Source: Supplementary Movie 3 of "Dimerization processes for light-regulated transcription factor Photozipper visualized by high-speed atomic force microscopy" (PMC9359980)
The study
The authors use high-speed atomic force microscopy (HS-AFM) to image single molecules of Photozipper (PZ), a shortened, modified form of the alga Vaucheria frigida's blue-light-responsive transcription factor AUREO1. PZ has a light-sensing LOV domain and a bZIP domain joined by a linker. Molecules are compared in the dark and under blue light.

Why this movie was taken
It is a reference for wild-type PZ. The protein is the mutant PZ-S2C, in which serines 162 and 182 are replaced by cysteines so that disulfide bonds link two molecules into a dimer whatever the light conditions. Purified protein (20 nM given for the matching still image) lies on mica in buffer under continuous blue light. There is no fluorescent label: colour shows height, brighter being higher (scale 4.3 nm for the still). Single panel, 100 × 100 nm, 200 × 200 pixels (0.5 nm per pixel), 0.5 s per frame, played at twice real speed; 22 frames, no printed clock.

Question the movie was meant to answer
What size and shape do the mutant molecules have, and how do they behave on the mica over time?

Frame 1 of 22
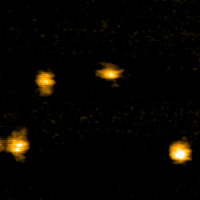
The system is a set of single Photozipper molecules resting on mica. Each chain carries a bZIP domain, whose basic region binds DNA and whose leucine zipper pairs with a partner, linked to a LOV domain that holds a flavin. From other work, blue light drives the LOV flavin to bond a nearby cysteine, and the resulting conformational change favours dimerization, which raises affinity for target DNA. In PZ-S2C, engineered disulfides should hold two chains together regardless of light, so this movie probes what a locked dimer looks like and whether it stays whole and in place.

At the start, four well-separated proteins lie on the mica, with a fifth possibly cut off at the edge beside the lower-left one. The lower-right molecule is compact, about 11 nm across and the tallest. The upper-left one is about 9 by 13 nm, with a high body and a lower lobe; the central one is flatter, with thin extensions, and the lower-left one has low protrusions around a tall core. The tall parts are probably the folded LOV domains and the low parts bZIP or linker, but tip broadening inflates widths. These differences may reflect adsorbed orientation or flexibility; one frame cannot prove each particle is a dimer.

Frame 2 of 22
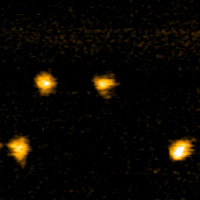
The central Photozipper molecule shifts across the mica while the others hold their places. Within 0.5 s its tallest part moves about 6 nm, down and toward the upper-left molecule, and its outline changes from a wide, flat shape to a more compact one with a low lobe below. The other three peaks shift only about 1–2 nm, so stage drift cannot explain the step. This molecule is probably held by fewer or weaker contacts, perhaps between its basic residues and the negatively charged mica, and thermal motion or a push from the tip lets it slide or pivot. Because each image is built line by line, some of the thin extensions I noted on it earlier may be movement during the scan.

The anchored molecules also rearrange: the upper-left one becomes rounder as its lower lobe merges with the body, and the lower-left one loses most of its upper protrusion. That would fit flexible parts around a folded core. No molecule visibly splits, but this does not yet test the disulfide link.

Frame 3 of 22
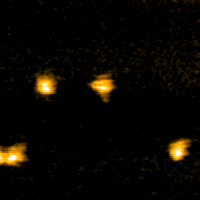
The lower-left Photozipper molecule now makes the largest move, while the central one stays within about 2 nm of where it landed. The lower-left molecule's tallest part moves 5–6 nm down and toward the edge, its lower tail disappears, and it joins tall material at the image boundary, where only a low trace lay before. The other peaks move 1–3 nm, so drift explains little of this, and my calling this molecule anchored was too strong: its hold on the mica probably loosens and re-forms. The joined shape could be two proteins in contact, or two lobes of one dimer spreading apart on a flexible linker. With the left part cut off, neither association nor opening can be claimed.

The upper-left molecule shows two close high points about 2 nm apart. In the companion movie of a wild-type dimer in light, the two LOV domains marked by the authors lie only about 2–2.5 nm apart, so these could be a LOV pair. The dip between them is slight, so the assignment stays tentative. The lower-right one narrows slightly but keeps its tall core in place, as expected for a folded domain with mobile flanks.

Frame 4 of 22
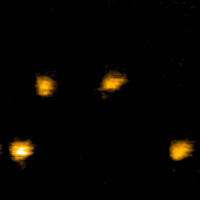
The lower-left Photozipper molecule reverses its excursion: its core moves about 5 nm back up and away from the edge, its lower tail reappears, and a gap of 3–4 nm opens between it and the edge material, which is again only a low trace. That trace was there before they joined, so brief contact between two separate proteins now looks likelier than one dimer spreading its lobes. A thin linker could still cross the gap unseen, so this is no evidence of a broken disulfide.

The central molecule also steps back, about 5 nm away from its upper-left neighbour, with a low fragment beside it that may be a mobile flank. Out-and-back steps in two molecules suggest they rock or slide around lasting contacts with the mica, while the other two keep their places.

Three molecules look lower, but the background dims too, so a baseline shift could explain this without any flattening of the proteins.

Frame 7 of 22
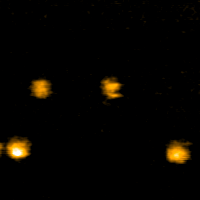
The central Photozipper molecule keeps changing both shape and position. It first becomes compact, about 9–11 nm across, as its centre moves about 3 nm up, then stretches to about 13 nm. In the last half second its centre steps nearly 5 nm back down, while the others move 0–2 nm, so most of the step is its own. It now shows a main body with a lower lobe whose centre is about 4 nm away. A narrowing in the same part of the body half a second earlier makes a real lobe more likely than a single sideways jump during the scan. The parts could be two LOV domains, or a LOV core with a bZIP or linker segment; they remain joined, as expected of a linked dimer but not proof of one.

The other three molecules hold their places, with a shared shift of 1–2 nm to the left that is probably drift. The lower-left one has lost its tail again. Its edge neighbour almost left view at first, then returned and now lies within 1–2 nm of it across a low bridge, so the neighbour probably moved or extended inward. Most of the molecules' heights rise and fall along with the background, which supports a baseline shift over protein flattening.

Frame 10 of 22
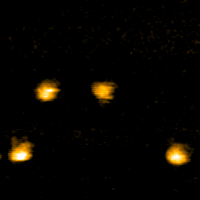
The upper-left and central Photozipper molecules move toward each other, cutting their centre spacing from about 35 to 28 nm over 1.5 s. The upper-left one creeps about 3 nm inward and then stops; the central one wavers before a final step of about 3 nm. Drift cannot move them in opposite directions, but about 16 nm of bare mica remains between them, so independent wandering explains this better than attraction.

The central molecule's lower lobe does not last: its outline becomes a slanted oval, then a body with thin low extensions, then a compact core with a low fringe. This favours mobile flanks over two fixed, separate domains. The upper-left molecule rises more than the central one and shows two high points about 3.5 nm apart, perhaps paired LOV domains, although one is a narrow streak that may be scan noise.

The lower-left molecule regains low upper protrusions. Its edge neighbour drops out of view within half a second and then returns only as a faint trace, so their contact appears transient and the neighbour itself is mobile. No molecule visibly splits.

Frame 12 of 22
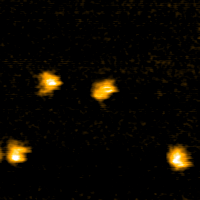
The upper-left Photozipper molecule appears to swap its high and low ends. Half a second ago its tall body had a low lobe above it; now the tallest part has moved about 6–7 nm, to near where that lobe lay, and a low tail remains where the body stood. The lower-right molecule shifts only about 2 nm, in the opposite direction, so drift cannot explain this. The molecule probably pivots around retained contacts with the mica, or two linked parts exchange heights; the height map cannot tell these apart.

The central molecule keeps its place while its core rises, then stretches into a slanted oval with two high points about 2.5 nm apart. That is about the spacing of the LOV domains marked in the companion wild-type dimer movie, so these may be a LOV pair. Its thin, low tail persists about 6 nm from the core through three successive scans, so it is more likely a real bZIP or linker segment than scan noise.

The lower-left molecule creeps about 3 nm toward its edge neighbour, which has come back into view, and a low bridge joins them in both scans, slightly lower in the second. Their contact therefore recurs, but the bridge is too low to show lasting fusion. No molecule visibly splits.

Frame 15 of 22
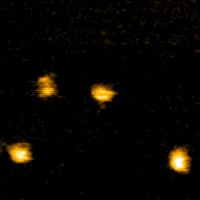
The upper-left Photozipper molecule rearranges again, closing up and then spreading its mass within 1.5 s. It first becomes one round body about 9 nm across, then extends a low lobe, and now has two stacked lobes about 6 nm apart. The lower lobe is taller, near where the earlier tail lay, so the high and low ends have reversed back. It has also lost height while the lower-right molecule looks taller, which a shared baseline shift cannot explain. The lobes lie farther apart than the 2–2.5 nm between LOV domains marked in the companion wild-type dimer movie, so they are either LOV domains that have moved apart or a LOV core beside a bZIP or linker segment; either way they remain joined.

The central molecule rounds up and its core now shows two high points about 3 nm apart, a closer match to a LOV pair. Its low tail stays about 5–6 nm from the core, strengthening the case for a real, flexible segment. The lower-left molecule keeps its low bridge to the edge neighbour for another half second, then pulls back, 2–3 nm in all and against the slight downward drift of the others, leaving only thin, low material between them. No molecule visibly splits.

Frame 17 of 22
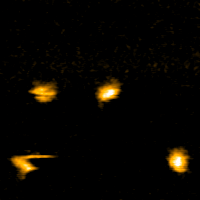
The lower-left Photozipper molecule loses its hold on the mica and moves during a single scan. Half a second earlier it was a whole body with a low upper protrusion; now its upper part is missing, a band only a few scan lines thick runs about 23 nm along the scan direction, and its tallest part lies about 6 nm away, mostly further down. The band is best read as a protein jumping or being dragged by the tip within about 10 ms, not as an extended linker, and the wedge below it as a moving molecule. Its edge neighbour had already faded from view half a second earlier, while this molecule was still whole in its old place, so the neighbour probably left the field before the jump rather than during it. Neither detachment nor dimer breakage can be judged yet.

The central molecule's core swings 3–4 nm away from the upper-left one while its tail stays within about 1–2 nm, suggesting that the tail is an anchor. The upper-left molecule closes its two lobes into a broader body, shifted about 3 nm downward, while the lower-right one stays in place, arguing against drift.

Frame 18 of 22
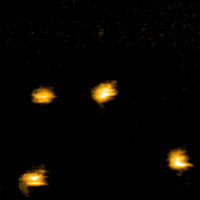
The lower-left Photozipper molecule has regained a hold on the mica after its jump. It is again a coherent body, about 14 nm wide, with its tallest part 5–6 nm beyond where the interrupted scan last caught it. Its old site is bare, and the 23 nm band has gone, confirming that the band was motion during scanning rather than an extended linker. The molecule therefore slid, or briefly detached and rebound nearby. Low material above it and a curved tail below are probably flexible bZIP or linker segments around taller LOV domains. No separate fragment remains in view, consistent with an intact dimer. The edge neighbour is still missing, but the resettled body has no more area or summed height signal than before the neighbour vanished, so it more likely left the field than joined this molecule.

The central molecule's core swings 2–3 nm back toward the upper-left one while its tail stays put, strengthening the anchor idea. The upper-left molecule becomes more compact; the lower-right one keeps its place despite a new sideways protrusion, too brief to call a domain.

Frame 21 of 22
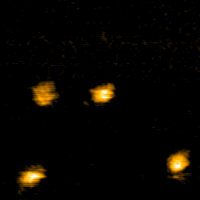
The four Photozipper molecules keep their places while their outer parts keep rearranging, so over these 1.5 s the motion is mostly internal. The lower-left molecule has settled after its jump, its core staying within about 2 nm. Its low tail appears in every scan and swings a few nanometres, supporting a real flexible segment, probably bZIP or linker. The edge neighbour has not returned.

The upper-left molecule flickers in height: low, then peaked, then a flat patch about 12–13 nm across. The central molecule stays tall, so a baseline shift cannot explain this; its LOV domains may be tipping or spreading on the mica, rather than unfolding.

The central tail vanishes, a low lobe returns, and then a fragment lies about 10–11 nm from the core toward the upper-left molecule, while the core moves only 1–2 nm per scan and ends with two high points about 2.5 nm apart, again close to the spacing of a LOV pair. This weakens my idea that its tail is the anchor. The fragment, and the new low strip under the lower-right molecule, could be attached through unresolved linkers, so neither shows that a dimer has broken.

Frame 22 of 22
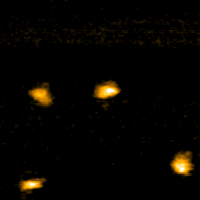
The Photozipper molecules end the movie still shuffling around their sites on the mica, each as one body. The upper-left molecule contracts from its flat patch into a narrower, slanted body, so that spread was reversible, as expected of folded domains tipping or regrouping rather than unfolding. The central molecule's fragment is gone from its side, and a low tail again lies beneath the core, 7–8 nm from its peak. This fits a bZIP or linker segment swinging on an unresolved tether, though a passing loose piece remains possible. The strip under the lower-right molecule has also gone, perhaps folded back into the body.

The lower-left core slips about 4 nm further down, continuing away from its original site rather than toward the place where its edge neighbour lay, and looks only about 6 nm deep along the slow scan direction, possibly because it moved mid-scan. The other molecules shift 2–3 nm in differing directions, so drift alone cannot explain this.

Over about 10.5 s no molecule visibly splits, consistent with locked dimers; without a dark or reduced comparison, the movie cannot show that the disulfides hold them.

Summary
Photozipper senses blue light with a flavin-binding LOV domain and binds DNA through a bZIP domain. In other work, light turns monomers into dimers and raises DNA affinity (PMC8184817); in PZ-S2C, engineered disulfides should keep two chains paired regardless of light. At 0 s, four separate molecules lay on mica, with a possible fifth at the edge. They then wandered by several nanometres, and their low parts rearranged around taller cores, which are probably LOV domains. The central molecule stepped about 6 nm by 0.5 s. The lower-left one joined its edge neighbour at 1.0 s, separated by 1.5 s, and was linked to it by a low bridge again at 5–6 s. The upper-left one reversed its high and low ends near 5.5 s and again by 7 s. The edge neighbour had faded from view by 7.5 s; at 8.0 s the lower-left molecule jumped during a scan, and by 8.5 s it was coherent and resettled. Part of the overall travel, about 6 nm, is shared by the other molecules and is probably drift. By 10.5 s no molecule had visibly split.

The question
The movie answers partly. The molecules are compact, irregular particles, usually 9–14 nm across after tip broadening, ranging from round to oval or two-lobed, often with a low tail (frames 1, 4, 12, 15). Paired high points 2–3 nm apart appear briefly (frames 12, 15, 16, 21), close to the 2–2.5 nm between the LOV domains marked in the companion wild-type dimer movie, so some cores probably hold two LOV domains. Height cannot be measured reliably here, because the scale is given only for the still and the baseline shifts. The molecules stay on the mica as single bodies that shuffle and change shape within 0.5 s (frames 2–4, 12–15); one jumps and resettles (frames 17–18).

The companion movies support reading them as dimers. Wild-type molecules in the dark are smaller and often move or vanish between scans, and those in light are a mix of compact, lasting bodies and smaller, fast-moving ones; the mutant molecules resemble the lasting ones. A wild-type dimer in another companion movie comes apart into two well-separated bodies, so such a split should have been visible here. Without the mutant in the dark or reduced, the role of the disulfides is still untested.

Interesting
The central molecule repeatedly shows a low tail 5–8 nm from its core (frames 12, 17, 22). It could be a bZIP or linker segment that swings freely without DNA. I am moderately confident that it is real, but not of its identity. Deleting the bZIP domain, or adding target DNA to see whether the tail becomes ordered, would test this.

The lower-right molecule barely moves beyond the shared drift, while the lower-left one travels about 20 nm overall (frames 1, 22). Identical proteins may adsorb in different orientations with different holds. The difference is clear, its cause uncertain, and tip force may contribute. Varying tip force, scan rate and salt across many molecules would help separate these.

The lower-left molecule repeatedly touches its edge neighbour, which drops out of view, returns, and is gone just before the jump (frames 3, 8, 11–13, 16). This could reflect weak dimer–dimer contact. The neighbour more likely left than merged, because the jumping molecule is no larger afterwards (frame 18). Confidence is low because the neighbour is cut off. A wider field, contact lifetimes at different concentrations, and mass photometry in solution would test it.

